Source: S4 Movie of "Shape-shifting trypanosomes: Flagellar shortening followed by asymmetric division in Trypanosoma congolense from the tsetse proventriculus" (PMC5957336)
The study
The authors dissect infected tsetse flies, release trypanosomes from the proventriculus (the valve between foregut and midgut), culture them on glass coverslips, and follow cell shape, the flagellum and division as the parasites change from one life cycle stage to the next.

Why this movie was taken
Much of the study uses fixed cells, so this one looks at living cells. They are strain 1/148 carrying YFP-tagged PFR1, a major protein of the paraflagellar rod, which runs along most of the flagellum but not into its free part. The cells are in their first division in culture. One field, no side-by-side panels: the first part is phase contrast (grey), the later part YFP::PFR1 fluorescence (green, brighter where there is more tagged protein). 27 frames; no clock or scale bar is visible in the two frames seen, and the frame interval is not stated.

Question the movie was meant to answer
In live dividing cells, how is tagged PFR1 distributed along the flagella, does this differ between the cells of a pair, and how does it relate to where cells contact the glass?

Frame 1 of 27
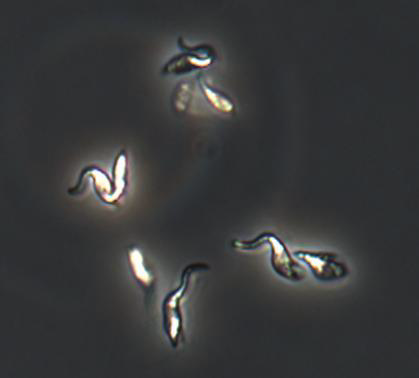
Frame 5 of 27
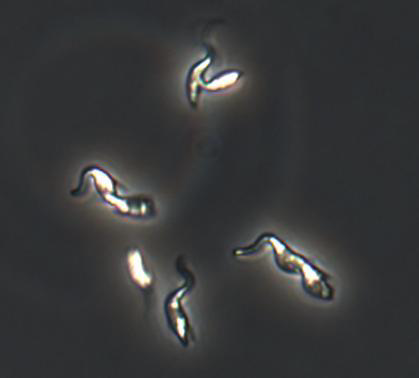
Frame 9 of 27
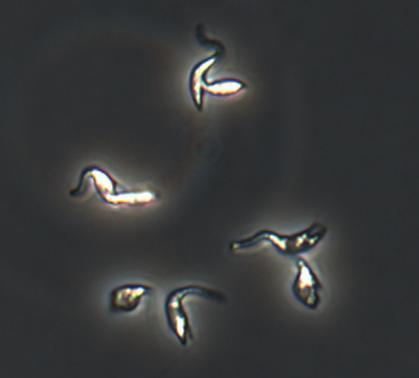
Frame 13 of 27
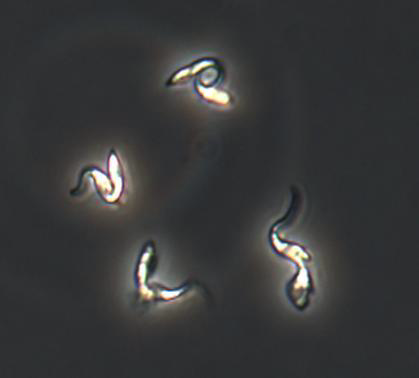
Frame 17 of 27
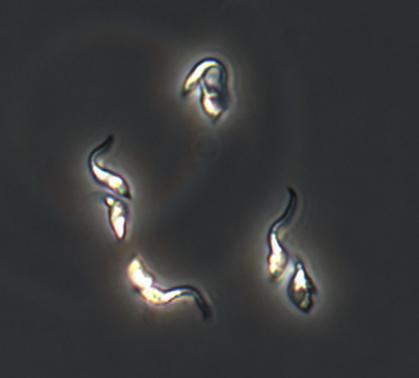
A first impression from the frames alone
The front tip looks held at first, then is released while the hold at the body-front narrowing survives. In frames 1-9 the right partner's front tip carries a small bright bead and shifts only slightly, even when the rear swings away in frames 8-9. Frame 10 catches the front blurred, with a ghost still at the old position. From frame 11 it points about a right angle away and no bead is evident, while the narrowing stays put. The left partner's tip is likewise steady in frames 1-14 and moves by frame 17. The frames show the motion. Inference: the cell passed from two holds (tip and neck) to one, a live glimpse of attachment moving from the tip to mid-flagellum. The notes recorded the swing but not a possible detachment or the bead. The bead could be only the tip tilting through focus, and a stiff resting front could look held.

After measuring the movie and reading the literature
Parasite's front tip pauses, then swings free
In one dividing trypanosome stuck to glass at mid-body, the thin front end stays nearly still for nine frames and then swings away while the mid-body stays put, but contact with the glass was not measured, and the bright dot at the tip behaves like a focus effect in the one other movie where it could be tested.

Contact between tip and glass was not measured and cannot be in these movies. What follows judges the motion, and how far it supports a lost tip hold.

These trypanosomes stick to glass by the flagellum. The first reader saw a dividing mother whose thin front tip, carrying a bright bead, stayed nearly still and then swung away while the neck of the body stayed put. This is one event in one of four pairs. It is real: the bead is 90-136 grey levels above background in frames 1-9 and gone in 11-18; the front is a blur in frame 10, then lies about 118 degrees away, with the neck moving only a few pixels. The tip drifted about 8 px before the swing. A second tip, in the left pair, stayed within 2 px for 14 frames without a comparable bead, then moved.

Is the bead a sign of contact? In S5, another dividing mother, the tip rests for 45 frames within 2-3 px, yet its bead ranges from 45 to 169. Brightness falls as the front shaft gets sharper (rank correlation -0.82) and, less strongly, as the rear of the mother does (-0.47). So the bead follows focus or tilt. It also persists as the tip moves off, appears in other orientations, and the tip is back near its first place at frames 141-142. The tip-attached cell in S1 has no bead. This is one cell for each test, and S1 is an earlier stage with different contrast; applying it to the S4 bead is inference.

Some measurements cut the other way. The steady left tip, the S6 tip (within about 2 px in most frames) and the long S5 pause would all fit a tip touch. The S1 tip, attached by the paper's account, itself scatters by up to about 6 px in two frames, so drift alone does not exclude a hold.

The neck anchor agrees with the PFR1 depot beside it, the authors' caption and scanning micrographs of the mid-flagellum in a pool on the substrate. Fixed images of dividing cells show no tip release.

The proposed change is already the paper's finding: attachment moves from tip to mid-flagellum, the tip 'was able to resume movement', and division follows; a review repeats it. A first hand-over in cells already dividing is unlikely. A brief, reversible tip touch remains possible and untested; interference reflection or TIRF imaging would decide. The observation stands, the detachment reading is not supported, and interest is low.

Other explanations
A. A transient tip touch in addition to the mid-flagellum anchor: about 21%. For: the steady left tip in S4, the steady S6 tip, the 45-frame S5 pause, abrupt onset of movement. Against: the beaded S4 tip drifts about 8 px (weak, since the S1 control scatters too); quiet spells also occur after the swing. Contact untested.
B. One-way developmental hand-over from tip to mid-flagellum caught live (first reader's inference): about 4%. For: the hand-over exists in this species. Against: the paper places it before division and these cells are dividing; the S5 tip (1 of 1) comes back to near its earlier place, and the left S4 front points the same way again. For the right S4 cell itself no return is seen in frames 11-18.
C. Artefact for the motion: below 1%. The neck and the left bend stay within a few px while the right tip moves over 60 px; the only splice is between frames 18 and 19.

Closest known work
Nearest: PMC5957336 (source, opened). Same species, strain and movie; reports tip attachment, then mid-flagellum attachment with the front free to move. Left as new: only that, within one movie, a dividing mother's front can be quiet and then swing; its cause is unknown.
PMC10734937 (review, opened at passages): repeats the tip-then-lateral sequence; no live release event in the passages read.
PMC11520290 (opened at passages): Crithidia attaches near the flagellar base, then shortens to a tip plaque; different geometry.
PMC10195081 (abstract only): Leishmania adhesion architecture; tip dynamics not checked.

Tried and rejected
Background phase correlation gave meaningless shifts (featureless background). Automatic tip segmentation failed in S5 and in both S5 and the main movie; none of those numbers is used. Template matching on the beaded tip replaced it and recovers the visible S5 pause and S4 bead, but misses other orientations (frames 100-101 and 131 were read by eye), so bead frequency is not counted. Main-movie tip scores below about 0.6 (right tip after frame 10, left tip after 15) were ignored. The top pair's tip track was not used because its curled body matches the template. The focus test was not run on the S4 right cell: nine frames with a drifting tip are too few.

